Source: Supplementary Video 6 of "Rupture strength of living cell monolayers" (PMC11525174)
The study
The authors grow sheets of MDCK II cells (dog kidney epithelium) one cell thick between two test rods, digest away the collagen underneath so that the sheet hangs freely, and pull on it while measuring force, to learn what sets the mechanical strength of an epithelium.

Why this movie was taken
It is one of a set testing the part played by the actomyosin cytoskeleton. A wild-type monolayer is treated with 50 µM blebbistatin, which blocks myosin contractility, for 20 min, then stretched in a ramp at 1% of its starting length per second by moving one rod with a motor. It is a low-magnification bright-field view (2x objective) with no fluorescent marker. The sheet lies between the two rods. The printed clock is in seconds and runs from -1208 s to 247 s; time 0 is the start of the stretch, so the earlier, longer part is before stretching. The file has 1456 frames, about 1 s apart by the clock. Scale bar 500 µm.

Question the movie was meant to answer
How does a monolayer with myosin blocked look before stretching, and how does it respond to the stretch?

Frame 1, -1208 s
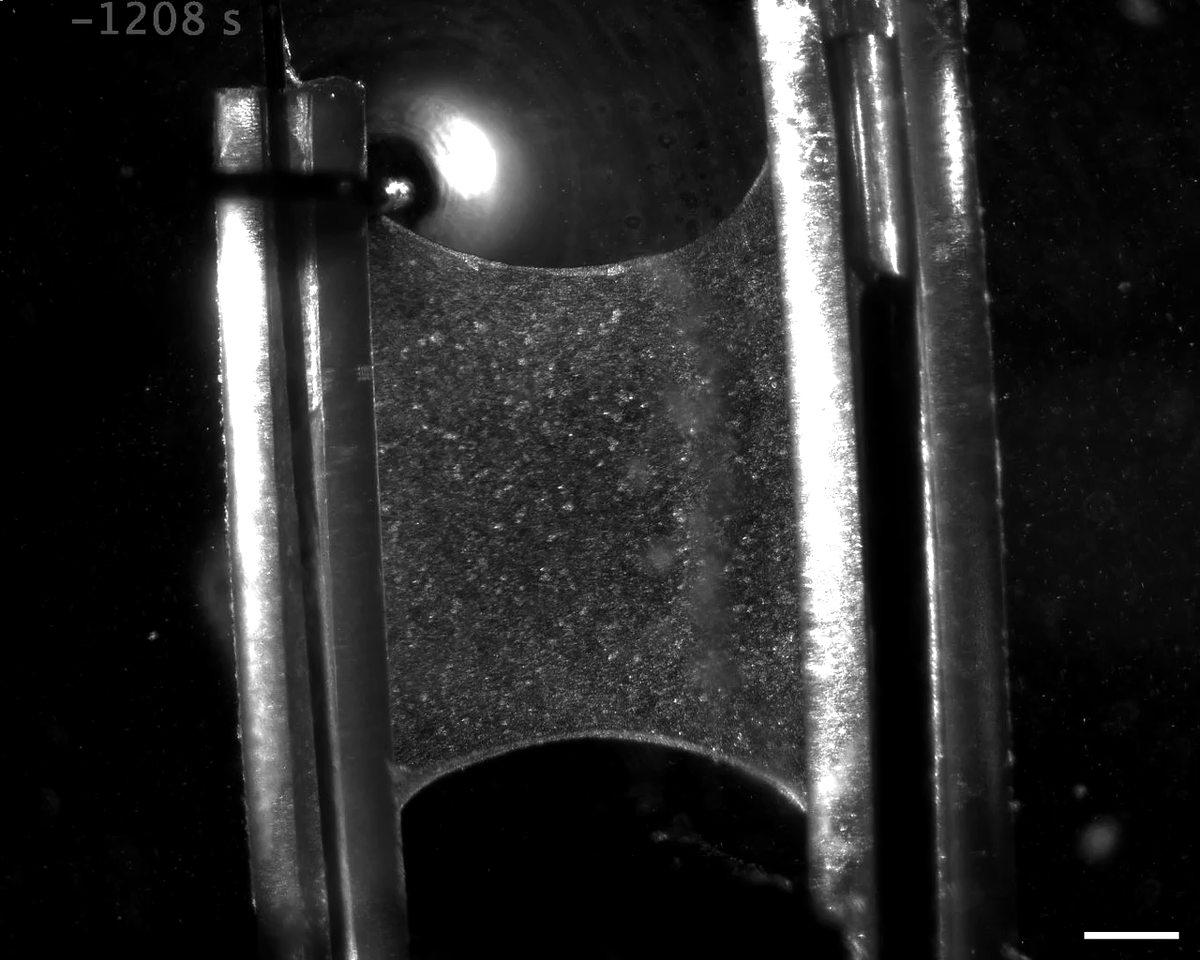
The system is a free-hanging epithelium: a one-cell-thick sheet of MDCK II cells held only by its attachment to two rods. With the collagen digested away, cell-cell junctions must carry all the load between the rods. In such epithelia, cadherin adhesions couple neighbouring cells' actin cortices, and desmosomes link their keratin networks. Myosin II pulls on the cortical actin, so the tissue is normally under tension even before anyone stretches it. Blebbistatin holds myosin II in a state weakly bound to actin, removing active pulling while leaving the actin, keratin and junctions largely in place. The later ramp therefore asks how the sheet bears load without its motors.

At -1208 s, about when the 20 min treatment should begin, the monolayer is intact, spanning roughly 2 mm between the rods with no hole or tear. Both free edges bow smoothly inward, as expected of a sheet under tension with unsupported margins, so myosin is probably still contracting; shape alone cannot separate active from passive tension. The fine grain is light scattered by cells too small to resolve well here, and the brighter specks are probably rounded or extruded cells. If myosin supplies much of this tension, the sheet should slacken as the drug acts.

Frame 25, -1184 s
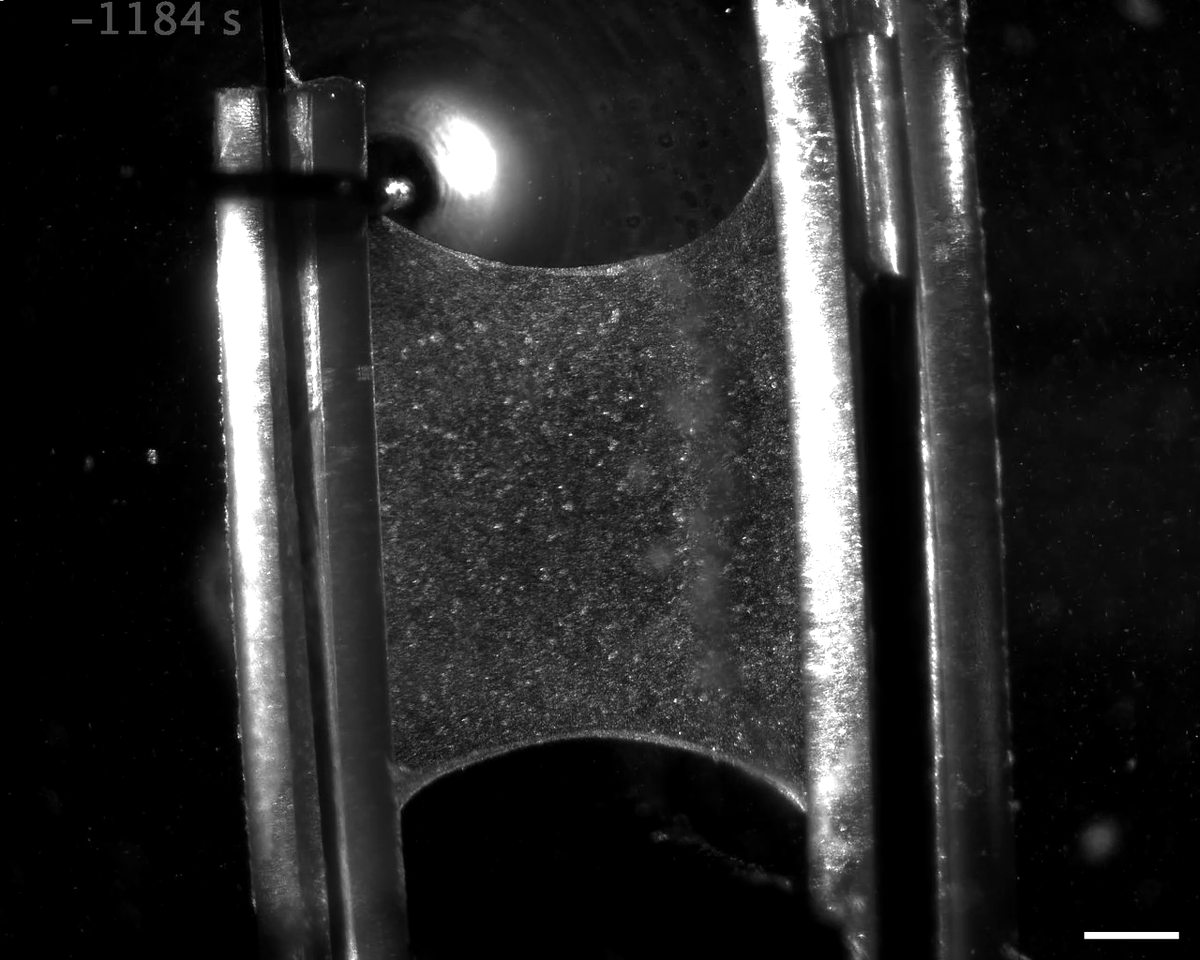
The monolayer has not visibly changed in these first 24 s: both free margins keep the same inward bow, the sheet stays attached along both rods, and individual bright cells hold their positions, so neighbours are neither sliding past one another nor separating.

That stability does not show whether blebbistatin has begun to act. The drug must mix through the medium, cross the membranes and bind myosin II, and in other cultured cells relaxation typically develops over minutes, so most motors are probably still pulling. Shape is also a blunt readout here. The rods fix the sheet's length, so tension could start to fall without the tissue moving, and the curve of a free margin depends on the balance between tension along that edge and tension within the sheet. If both dropped together, the outline could stay much the same. The slackening anticipated earlier may therefore be subtle or appear late, and only the force measurement would reveal it directly.

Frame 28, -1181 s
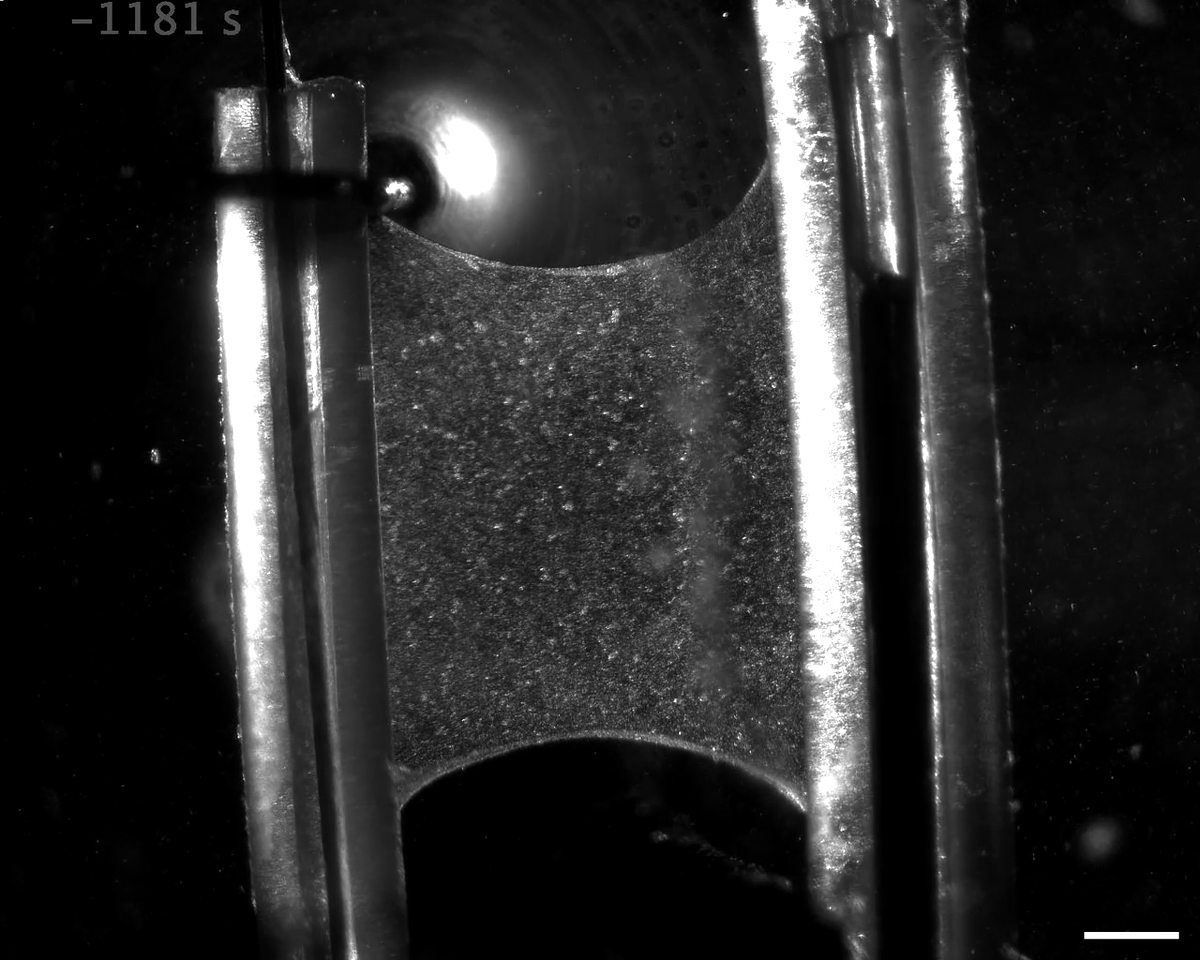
The monolayer did not visibly change over these 3 s: the cells beside the rod and along the free margin keep their positions relative to one another, and the margin keeps its inward bow. The junctions are therefore still holding the sheet together, with no sign of cells parting or of the tissue peeling from its attachment.

Three seconds is short compared with the minutes over which blebbistatin usually relaxes cultured cells, so this stillness says nothing about how much myosin II is already inhibited. It does set a useful baseline: at fixed length the tissue shows no rapid creep or recoil, so the forces acting on it are close to balance.

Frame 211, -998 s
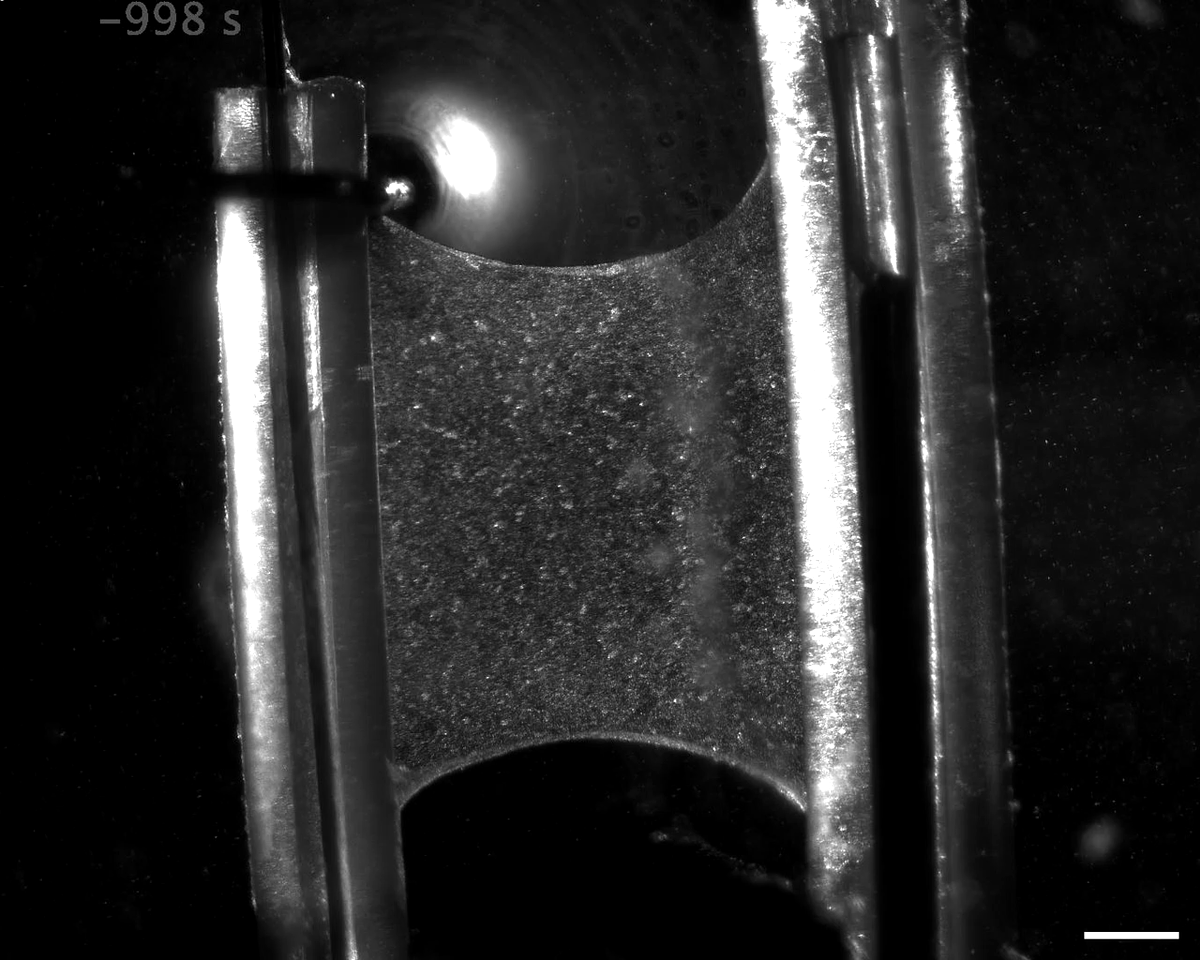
The monolayer stays whole through about three more minutes of treatment, and it begins to ease very slightly. The two free margins each move outward by about 4-5 µm while the rods stay still, so the waist gains roughly 10 µm in 2.6 mm. Cells through the middle of the sheet also glide together by several micrometres toward the upper margin, without parting or changing neighbours. These shifts are smaller than a cell, but a sheet losing inward pull would start this way. Blebbistatin should by now be reaching many motors, and slow passive creep of a hanging tissue is the main alternative.

The cells' fine scattering pattern changes throughout the sheet: some bright points fade and others brighten. Cell surfaces are probably changing height or curvature, but this cannot be credited to the drug. A vehicle-treated sheet from the same study turns over its pattern at least as fast, so ordinary surface activity would explain it. Junctions, actin and keratin evidently keep the sheet continuous as it eases.

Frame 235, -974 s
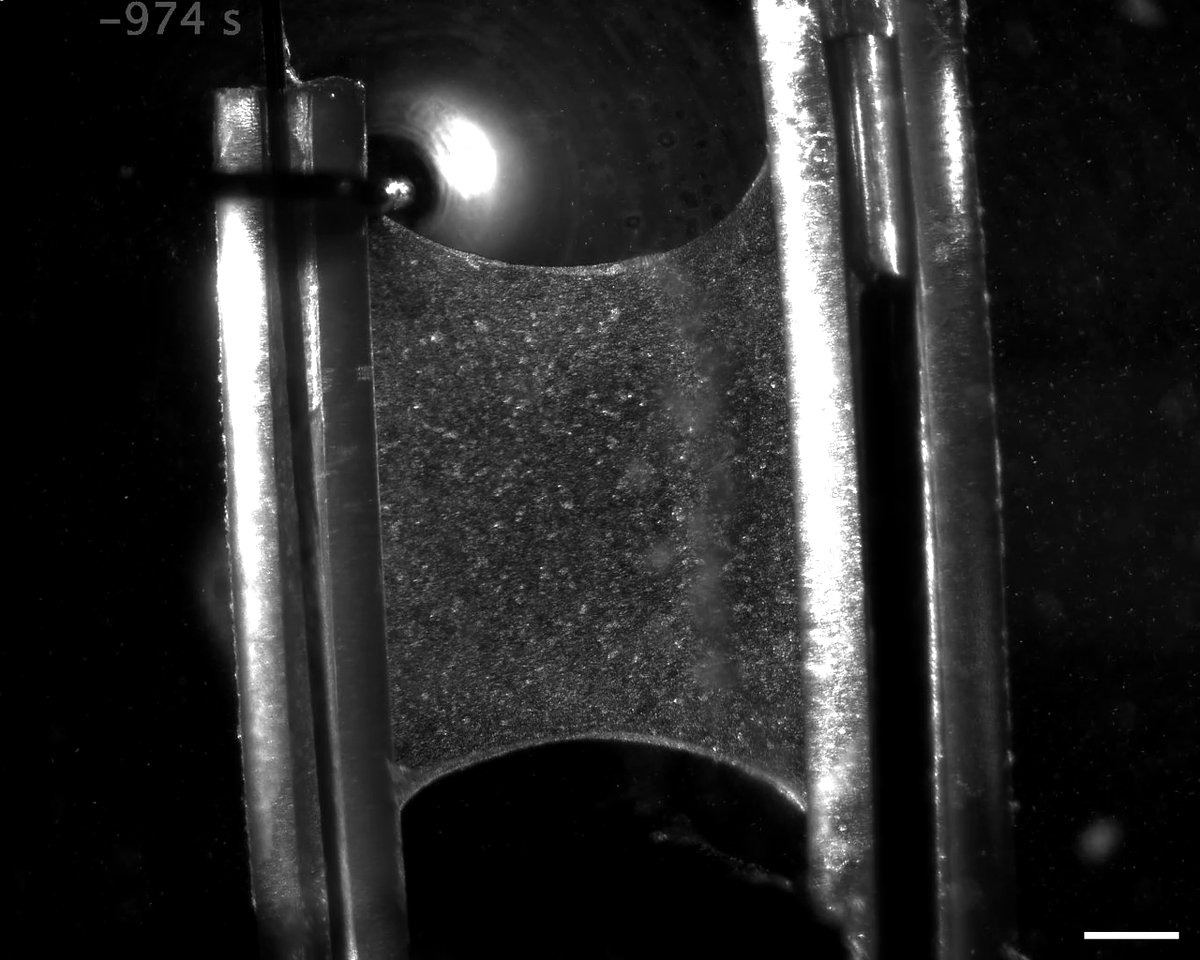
The monolayer did not measurably change shape over these 24 s, almost four minutes into the recording. Both free margins keep their inward bow, the cells stay joined along the rods, and the bright cells below the upper margin hold their places, so junctions and attachments still carry whatever tension remains.

The cells' scattering pattern is mostly preserved from moment to moment, and it changes by the same amount as over 24 s at the start of the recording. Surface turnover is therefore slow, steady and so far unaltered by treatment, which fits ordinary activity of cell surfaces better than cortices relaxing as blebbistatin inhibits more myosin II. With the rods fixing its length, the tissue can lose active tension without showing it over so short a time.

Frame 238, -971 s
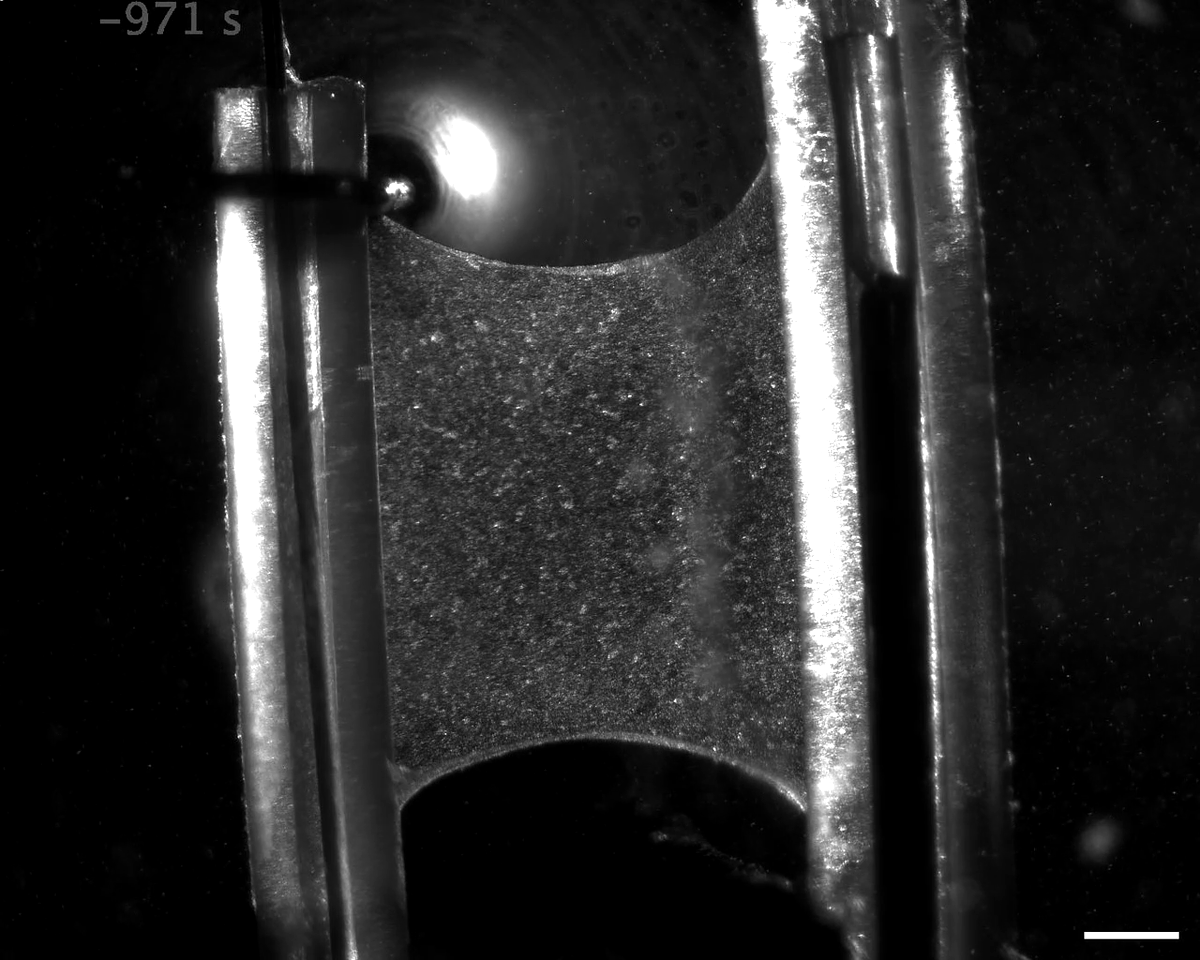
The monolayer did not visibly change over these 3 s. The cells along the upper free margin and beside the thicker rod keep their places relative to one another, the margin keeps its inward bow, and no gap opens between neighbours, so the junctions still hold the sheet in near balance with its supports.

About four minutes into the recording, blebbistatin is probably still inhibiting more myosin II, but three seconds is too short to show a relaxation that unfolds over minutes. The stillness does argue against an abrupt loss of tension or a sudden slip at a junction or rod attachment, either of which would be expected to shift the margin or nearby cells. It cannot tell a sheet still pulled by its motors from one held taut passively between the rods.

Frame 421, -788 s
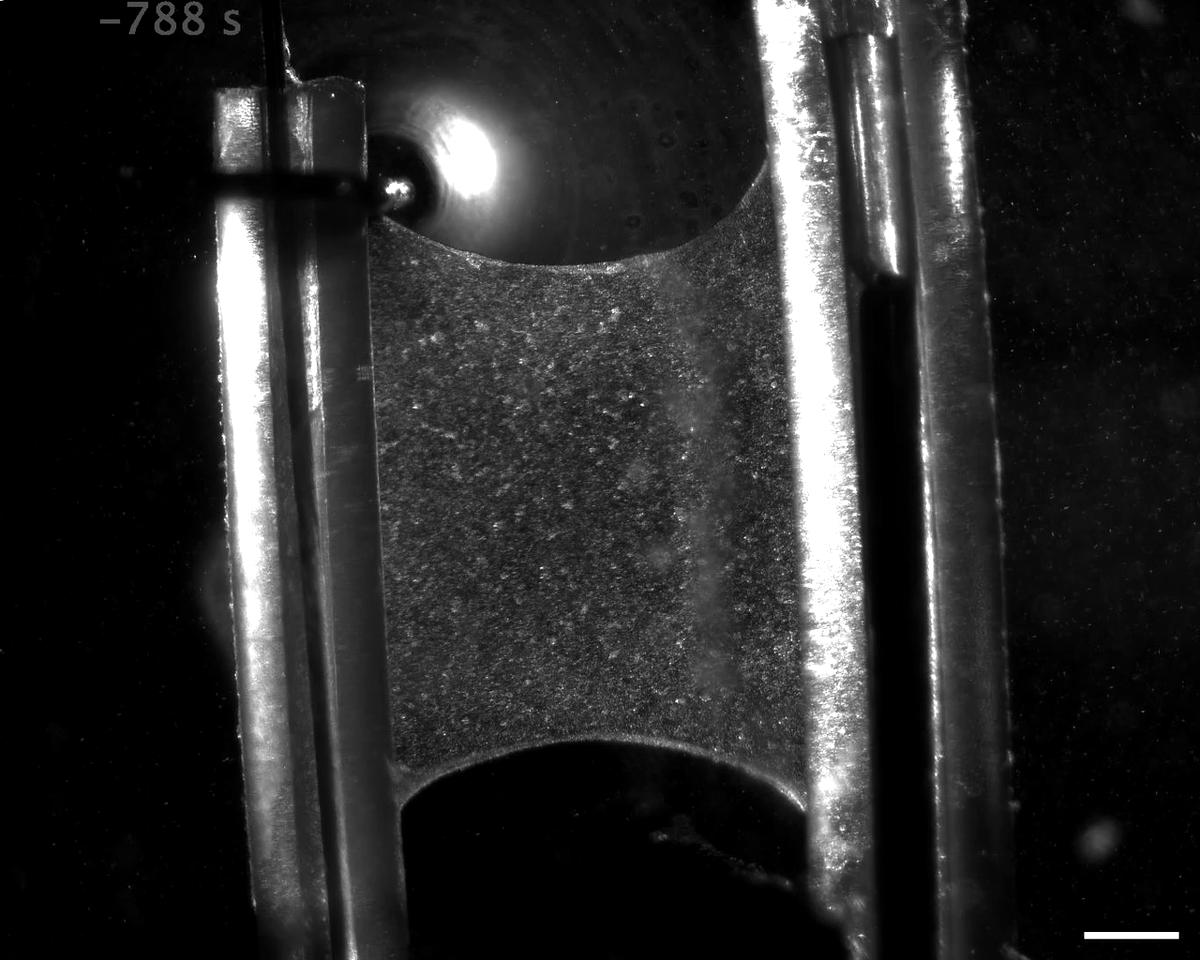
The monolayer stays whole through about seven minutes of treatment while both free margins keep easing outward, by about 5-6 µm each over these three minutes. The waist has now gained roughly 25 µm since the start with the rods motionless, and landmark cells keep their neighbours, so the sheet is spreading sideways rather than rearranging.

A free margin is drawn inward by tension in the sheet and held straighter by tension along its own edge. Its flattening therefore suggests that the sheet's inward pull is falling more than the edge's, as expected if blebbistatin is removing contractile tension from the cells. In a vehicle-treated sheet of the same study the waist narrowed over its wait instead, which favours the drug over simple creep, although one sheet of each kind is weak evidence.

The cells' scattering pattern continues to turn over at the earlier pace across the whole sheet, somewhat more near the lower margin, so it adds little about tension. Out-of-plane sagging would tend to shorten the visible width, so it would not by itself explain this widening.

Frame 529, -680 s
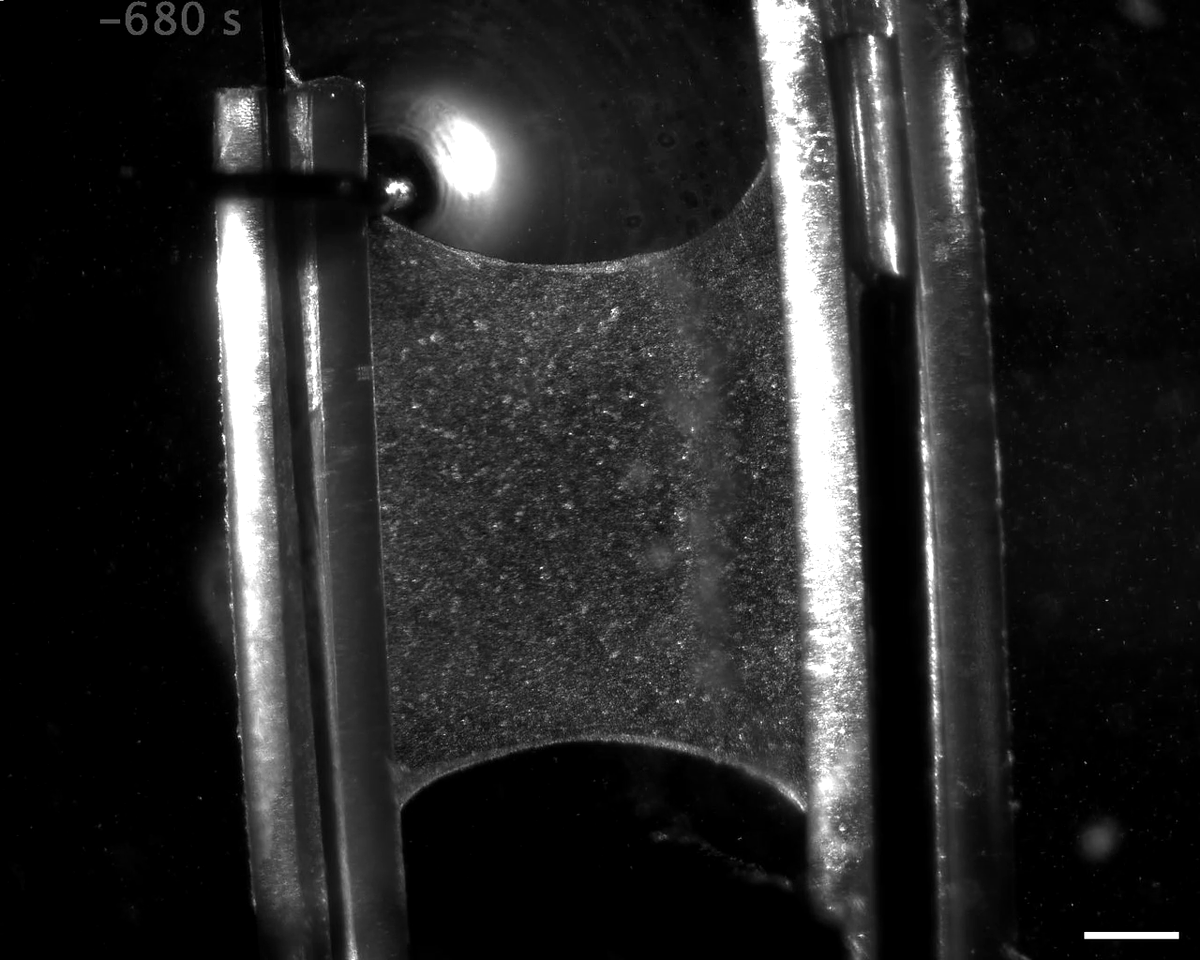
The monolayer widens slightly further by almost nine minutes of treatment, with no tear, no cells parting and no peeling from the rods. The free margins ease outward by another 3-5 µm each, bringing the waist's gain to about 35 µm in 2.6 mm, and the bright cells below the upper margin keep their neighbours. The rate, around 4 µm per minute, is no lower than before, so relaxation is not levelling off. Blebbistatin has probably inhibited much of the myosin II by now, and loss of inward contractile pull is a likely cause, with passive creep as the alternative.

The cells' scattering pattern drifts at an unchanged pace, as ordinary surface activity would.

Ongoing motor activity is apparently not needed to keep cells joined at this fixed length over these minutes. Junctions, keratin and the remaining crosslinked actin could preserve continuity under low load, but that says little about how the sheet will bear stretch.

